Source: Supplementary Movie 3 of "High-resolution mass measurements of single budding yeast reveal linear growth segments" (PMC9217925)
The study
The authors adapt a cell balance ("picobalance") to follow the total mass of single Saccharomyces cerevisiae cells in culture while imaging them. A cell is stuck to the free end of a tiny concanavalin A-coated cantilever. A weak blue laser makes the cantilever oscillate; its natural resonance frequency depends on the attached mass. They ask how mass changes during the cell cycle.

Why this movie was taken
It pairs images and mass of one cell, recorded in the high-resolution continuous mode. Cells are a prototrophic haploid strain in preconditioned minimal medium with 2% glucose at 30 °C; the exact strain for this movie is not stated, and no fluorescence is shown. Left: differential interference contrast (DIC) image of the cantilever end carrying the cell, with a clock in minutes. Right: total mass (pg) against time (min); black is raw data (sampled every 10 ms), red is a moving average (100 s window). The clock runs from 0 to 115 min over 24 frames, about 5 min apart. Scale bar 10 µm.

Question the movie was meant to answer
How do the appearance and total mass of a single yeast cell change over time, and how does the rate of mass change behave?

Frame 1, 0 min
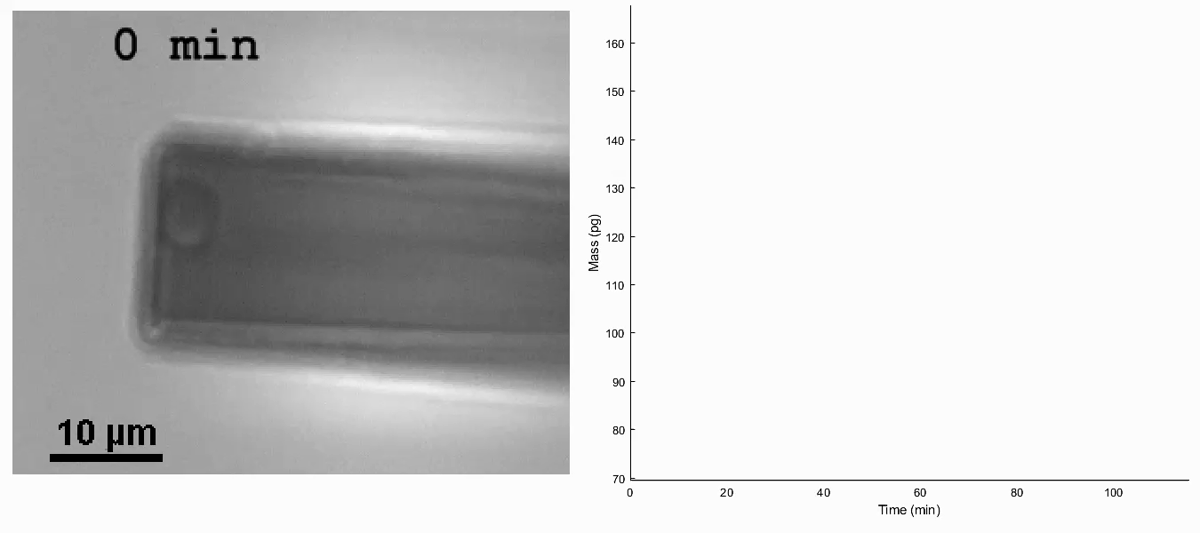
A single haploid budding yeast cell is held by its wall to the free end of the cantilever, where concanavalin A binds the wall's mannoproteins. It takes up glucose and salts through plasma-membrane transporters and turns them into protein, wall polysaccharide and other biomass. Water follows by osmosis, and turgor stretches the wall where new material is inserted. Total mass therefore counts water as well as dry matter.

In budding yeast generally, a G1 cell grows until G1 cyclin–Cdk activity triggers Start. Polarised actin and secretion then direct most surface growth into a bud, while the mother enlarges little; mitosis, cytokinesis and septum digestion follow. The experiment asks whether mass gain is smooth through this sequence or changes rate in phases, which could reflect shifts in metabolism, biosynthesis or water uptake.

Right now the cell is a slightly oval body about 5 by 6 µm, with no bud I can resolve, so it is probably in G1 or very early in budding. A small bud could be hidden by the low contrast over the cantilever or lie above or below focus. An ellipsoid this size at typical yeast density would weigh roughly 80–90 pg, but no mass has been plotted yet, so its growth rate is still unknown.

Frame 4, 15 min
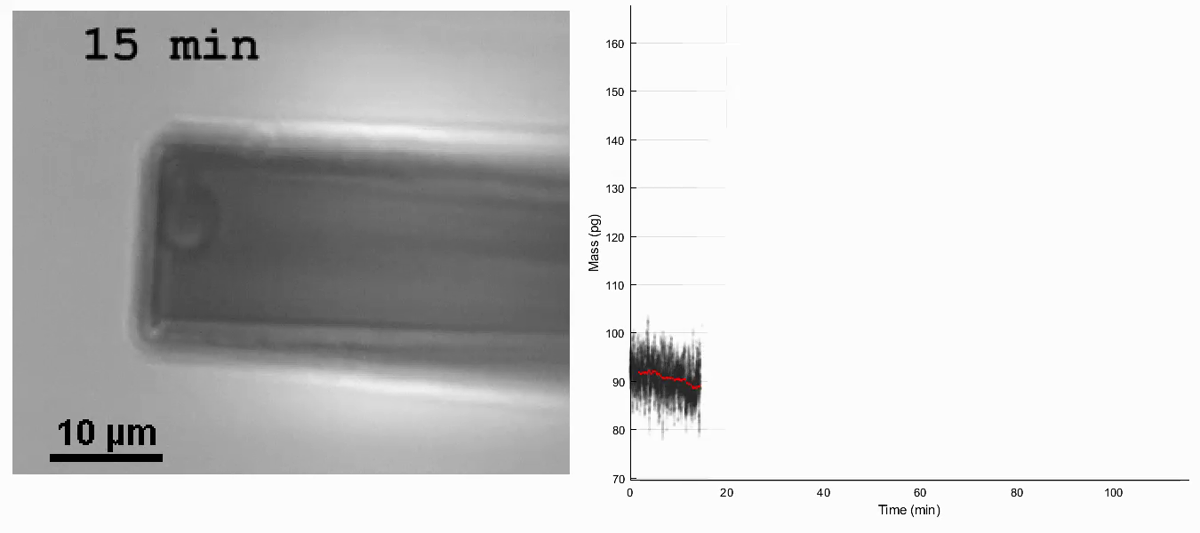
The cell is not gaining net mass yet. Its averaged mass holds near 92 pg for about 5 min, then slips to about 89 pg, close to the weight expected from its outline. Steady growth with a doubling time near 100 min would have added roughly 10 pg by now, so the balance between uptake and loss is probably different from that of a fast-growing cell.

A 3% loss is unlikely to be mostly dry matter, because that would mean losing around a tenth of the cell's solids in glucose medium. A small efflux of water and osmolytes, perhaps as the cell adjusts to attachment, is more plausible. Slow resonance drift or a slight shift of the cell on the cantilever could also mimic it, and DIC cannot detect a 3% volume change. Two other cells in this study's movies also stay nearly flat for their first 8–10 min, which fits settling after attachment, although in one of them the rise began as budding started.

The cell body stays a single rounded form at 5 and 10 min. At 15 min a faint, narrow feature first shows at its pole beside the cantilever's side edge. It could be an emerging bud, but the contrast is too weak to tell from this frame.

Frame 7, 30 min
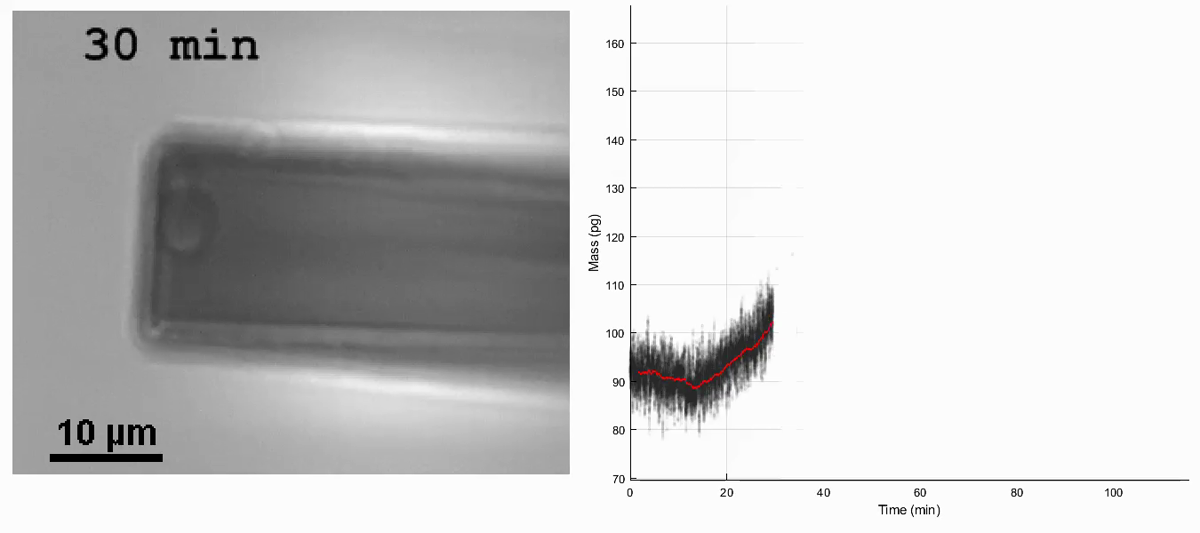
The cell has begun to bud and, over the same minutes, switched from slight loss to sustained net growth. The faint feature at the cell's pole, absent until 15 min, strengthens by 20–25 min into a small rounded body with a lit face about 1 µm wide, so it is very probably a bud and the cell has passed Start. From 25 min the mother also sits slightly farther from that side, as if the growing bud pushes her away.

The averaged mass turns upward near 14 min and climbs from about 89 to 102–103 pg by 30 min. The gain is about 0.8 pg/min until 24 min, then nearly flat for a minute or two, then about 1.3 pg/min. That short pause is close to the size of the trace's wobble, but the overall rise is not. A 15% gain in 16 min, equivalent to doubling in about 80 min, suggests that glucose uptake and biosynthesis now outpace losses, with water following the new solutes. The reversal argues against steady one-way drift. Its timing fits a cell-cycle transition, but recovery from attachment could coincide with budding by chance.

So small a bud can hold only a few picograms of the 13–14 gained. The mother probably took up most of it; spread over her, it adds only about 0.25 µm in diameter, too little to see.

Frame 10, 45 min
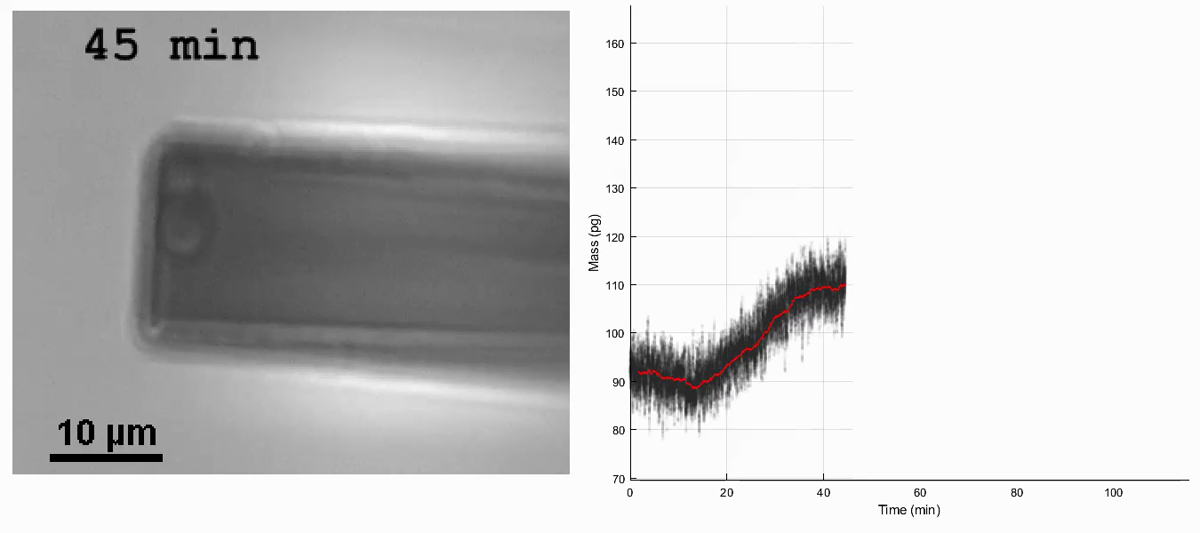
The cell's net growth slows and nearly stops while its bud keeps enlarging. Its averaged mass rises from about 102–103 to 109 pg by 38 min, with a brief slowing near 32 min, then stays at 109–110 pg to 45 min. At the earlier pace of about 0.9 pg/min, the last 7 min would have added some 6 pg, so this plateau exceeds the trace's wobble.

The bud widens from about 1 to roughly 2 µm and is now plain beside the mother, well after it first appeared, so the plateau does not mark bud emergence. A sphere 2–2.5 µm across would weigh only about 5–9 pg, so it cannot hold all 20 pg gained since the minimum; the mother probably grew too, unless more bud lies out of focus.

Biosynthesis need not have stopped: polarised secretion could keep moving material from mother to bud without changing total mass, while net uptake of water and solutes falls. In other work, glucose-uptake flux is high in G1, drops after budding and stays low through most of S/G2/M [PMC9970877]. A cell-cycle-linked fall in uptake is therefore possible here, but these data cannot identify the cause.

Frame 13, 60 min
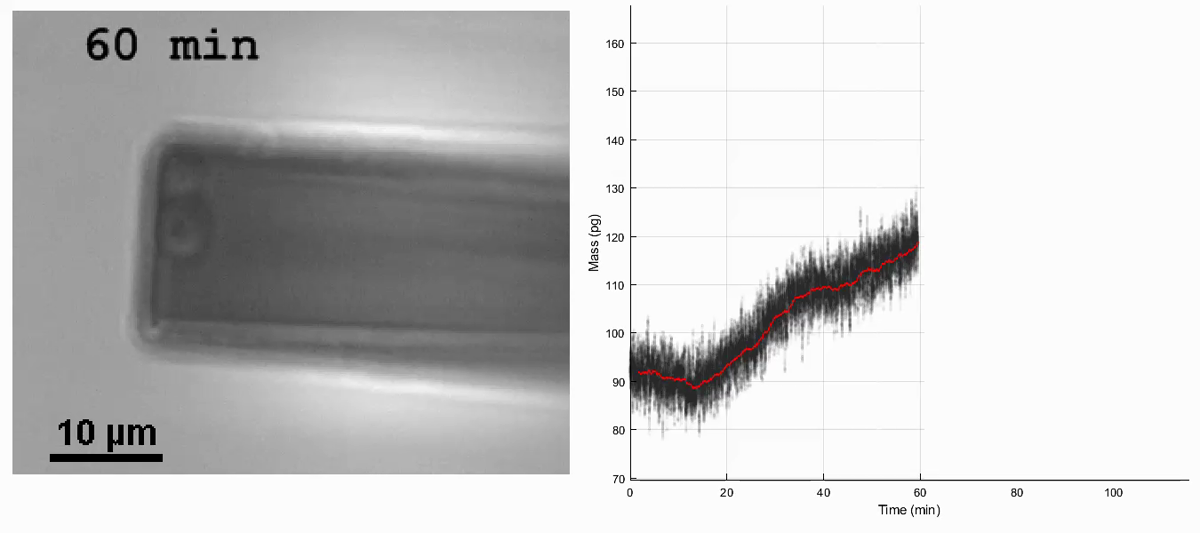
The cell resumes net growth after its plateau, but more slowly than before. Its averaged mass rises from about 110 to 118 pg, near 0.6 pg/min, compared with about 0.8 pg/min between 14 and 38 min. Relative to its size, the slowdown is greater: this pace would take over two hours to double the mass. The rise levels off briefly near 50–52 min, a pause barely larger than the trace's wobble. Recovery shows that the plateau was temporary, so exhausted glucose or lasting damage is unlikely to explain it.

The probable bud looks somewhat larger, perhaps nearer 3 µm across. Growing from 2 to 3 µm would require about 10 pg, close to the whole gain, so the new mass could be going mainly into the bud through polarised secretion. Its blurred edge makes this only a rough budget.

A compact spot now stands out inside the mother. It could be a vacuole or another organelle, but a focus shift could also reveal it, so it does not mark a cell-cycle stage.

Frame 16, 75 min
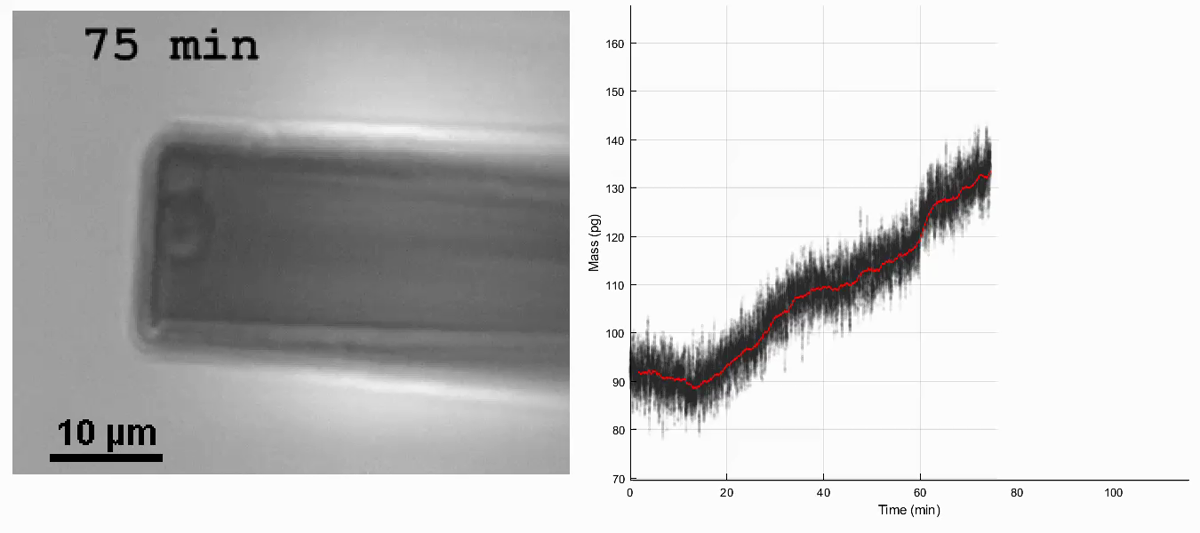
The cell's measured mass jumps, then returns to a slower rise. The average climbs from about 119 to 127 pg between 60 and 64 min, near 2 pg/min, flattens until about 68 min, then reaches roughly 134 pg by 75 min. Over those last 11 min, the average rate is about 0.6 pg/min, close to that before the jump.

The jump is too abrupt for biosynthesis. The raw signal steps up by about 5 pg within roughly half a minute at 60 min, then rises another 3 pg or so near 61–62 min. Part of this is therefore probably mechanical, such as a small change in how the cell is held or coupled to the cantilever, or an instrument step. No sideways movement of mother or bud accompanies it, so a change in height or wall contact would have to be invoked. A pulse of osmolyte uptake with water following is less likely but not excluded. In another cell from this study, a larger lasting step came as the daughter visibly tipped over the cantilever edge, so a persistent step need not mean growth.

The bud remains beside the mother and enlarges at most slightly. The mother's internal spot fades by 75 min while her outline persists, fitting a focus or organelle shift, so neither feature reveals whether mitosis has begun.

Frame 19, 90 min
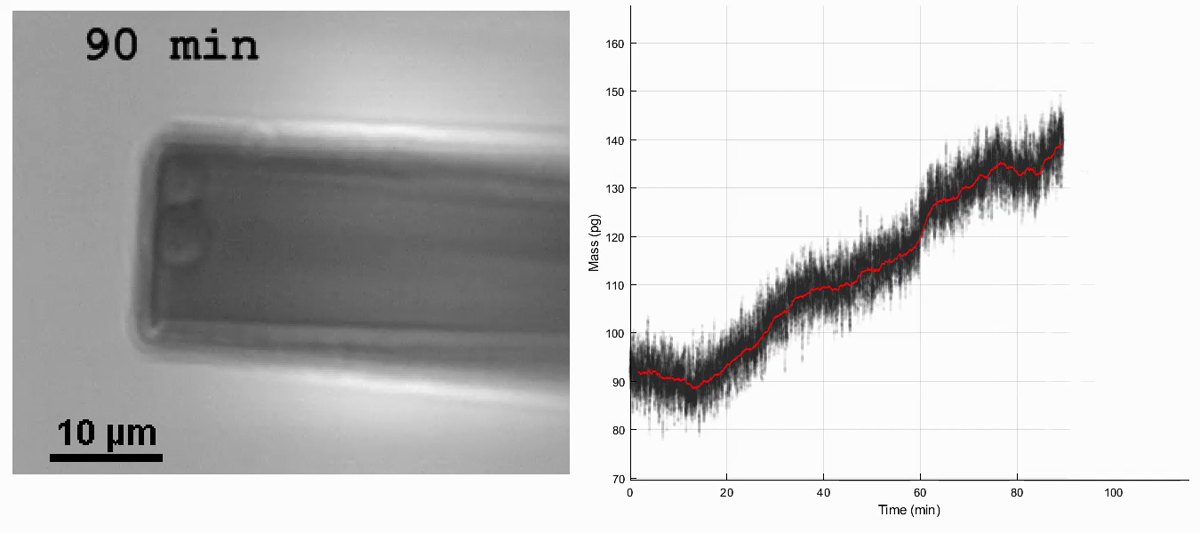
The mother and her bud rearrange abruptly, probably as they separate, while net growth stalls. Between 75 and 80 min the mother is displaced about 0.6 µm away from the bud, more in one interval than in any other so far, and the bud's face toward her advances by a similar amount while its far side stays put. A sharp dark seam then lies between them and persists to 90 min. The cantilever itself does not move. Such a snap fits digestion of the septum after cytokinesis; other yeast work uses a dark line between the cells and rapid detachment of the daughter to time division [PMC9970877]. A purely mechanical slip on the concanavalin A could look the same, and no septum or nucleus is labelled here.

Their combined averaged mass reaches about 135 pg near 77 min, slips to about 133 pg and stays there until roughly 84 min, then climbs to 139–140 pg by 90 min, near 1.2 pg/min. The slight dip is close to the trace's wobble, but about 8 min without net gain is not. The stall thus overlaps the probable separation: uptake may only have balanced losses around division, or the shift may itself have lowered the reading slightly.

The bud is now about 3.5–4 µm across. A sphere that size weighs some 25–37 pg, still below the 50 pg gained since the minimum, so the mother may have enlarged too.

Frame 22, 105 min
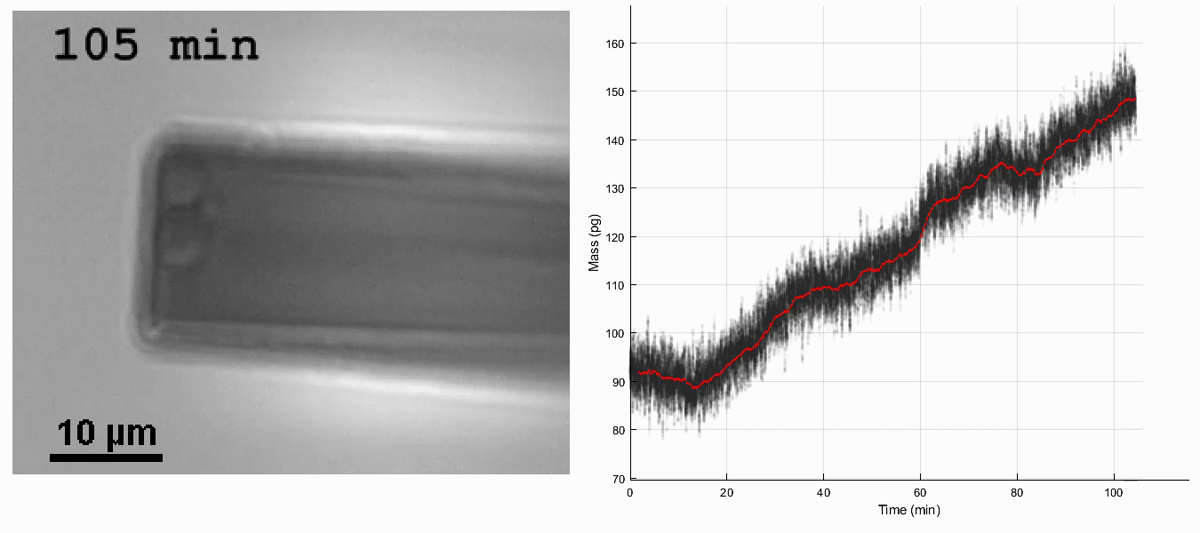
The mother resumes budding while she and her first daughter sustain net growth for most of this interval. A small rounded bump emerges on the mother's edge at about 95–100 min, right beside the seam with the first daughter, and is clearer at 105 min. Haploid yeast usually place a new bud next to the previous division site, in the axial pattern [PMC10617600], so this is probably a second bud. It appears some 15–20 min after the abrupt shift of the pair, which supports reading that shift as separation followed by a short G1 in the mother. An organelle or focus change is less likely because the bump lies outside her outline, but no septin or nuclear marker confirms it.

The combined averaged mass rises from about 139–140 to 148 pg, near 0.7 pg/min, so uptake and biosynthesis again outpace losses. This is slower than the 1.2 pg/min restart. A flattening near 95 min is within the trace's wobble; the average is also flat from about 103 min, too briefly to judge yet.

The absolute pace is slightly above that at 45–60 min, in rough proportion to the heavier pair. These two stretches alone are therefore compatible with gain scaling with mass; it is the intervening stalls and the jump that break a smooth curve. The first daughter stays beside the mother.

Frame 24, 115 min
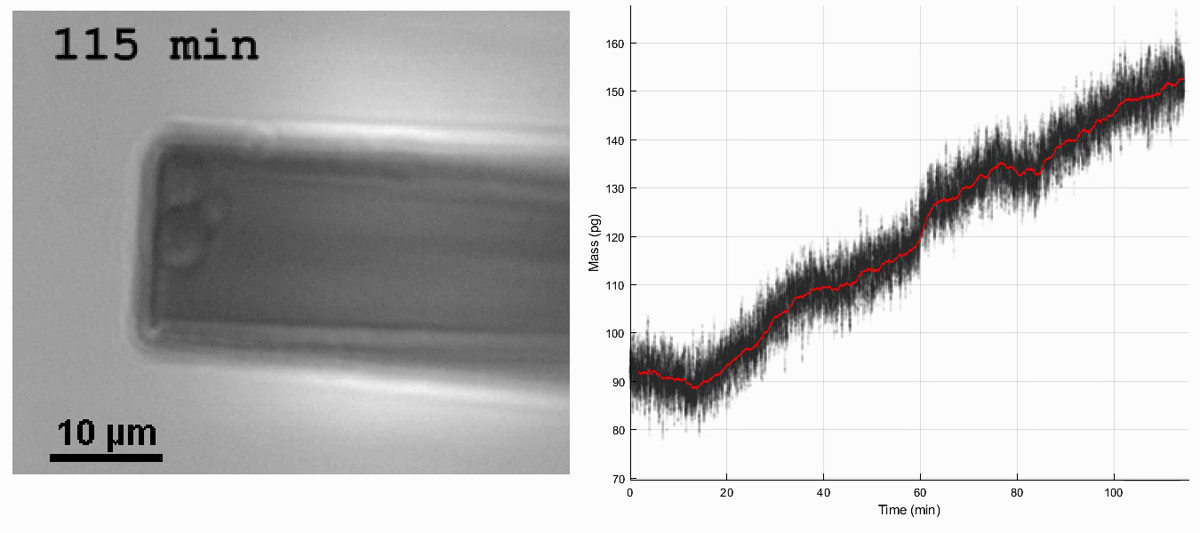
The mother, her first daughter and a probable second bud slow their net growth almost to a stop, then regain it. Their combined averaged mass creeps from about 148 to 149 pg between 102 and 109 min, near 0.2 pg/min, then reaches about 152 pg by 115 min, near 0.5 pg/min.

The bump on the mother persists and grows, now with a clearer, rounded edge about 1.5–2 µm across, which strengthens the case for a second bud. If so, the mother has passed Start again while her first daughter still sits beside her. The slow stretch follows this bud's emergence at 95–100 min by several minutes rather than coinciding with it. The first cycle ran in the same order: the bud appeared as growth turned up near 15 min, and a plateau came later, at 38–45 min. A fall in net uptake after bud emergence would fit both, but the delays differ and two cases in one cell cannot establish a link.

Since the minimum, total mass has risen about 70% in 100 min, an average doubling time near 130 min. The gain came in stretches of differing rate, whose metabolic, osmotic or mechanical causes these data cannot separate.

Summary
A budding yeast cell turns glucose into protein, wall and other biomass. Water follows the new solutes, and polarised secretion directs surface growth into a bud. Over 115 min this cell and its attached progeny went from about 92 to 152 pg. Mass first slipped to 89 pg at 14 min, probably through water loss, attachment effects or drift. A probable bud then appeared at 15–20 min, as mass began to rise at about 0.8 pg/min until 38 min; it stalled near 109–110 pg until 45 min while the bud kept enlarging. Growth resumed at about 0.6 pg/min, the reading jumped by 8 pg at 60–64 min, and it continued to about 135 pg at 77 min. Between 75 and 80 min mother and bud shifted apart abruptly, leaving a sharp dark seam, probably as they separated, and mass stalled until about 84 min. It then climbed to 148 pg by 102 min while a second bump, probably a new bud, emerged on the mother at 95–100 min. Mass nearly stopped until 109 min, then rose again. The first bud reached about 3.5–4 µm. Nuclear division and the septum itself were not resolved.

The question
The movie answers the question partly. Mass is clear: the 30, 60, 90 and 115 min frames show a rise of about 70% from the minimum, in roughly linear stretches with changing slopes and stalls at 38–45, 77–84 and 102–109 min. After the minimum, a single straight line fits the whole trace somewhat better than a single exponential (typical misfit 2 against 3 pg), but the stalls and the jump depart from both. Appearance adds landmarks: unbudded at 0 min, budded from 15–20 min, probable separation at 75–80 min, and a second bud from 95–100 min. Without cell-cycle markers these remain approximate. One cell without an empty-cantilever control cannot exclude instrumental contributions, especially at 60 min, where about 5 pg appears within half a minute.

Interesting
First, the probable second bud appears beside the seam some 15–20 min after the pair's abrupt shift, while the first daughter still sits next to the mother. The mother has probably re-entered the cycle after cytokinesis, with concanavalin A holding both cells in place. I am moderately confident; labelled septins and a nuclear marker would test it.

Second, the first bud emerged as growth turned up, not at a stall, and both buds were followed later by slow stretches, while the 77–84 min stall overlaps probable separation. Net uptake might fall after budding and again around division. In other work, glucose uptake drops after budding and rises again toward mitotic exit [PMC9970877], which fits the first but not clearly the second. Confidence is low. Aligning many cells to septin-ring assembly and cytokinesis, with empty-cantilever controls, would test it.

Third, the visible buds account for perhaps 27–42 of the 63 pg gained, yet the mother's outline does not widen. Some of the 8 pg jump may be mechanical; the rest could reflect growth in the mother's depth, a denser mother or bud out of focus. Confidence is low to moderate; three-dimensional volume imaging with mass, plus beads placed along the cantilever, would separate these.

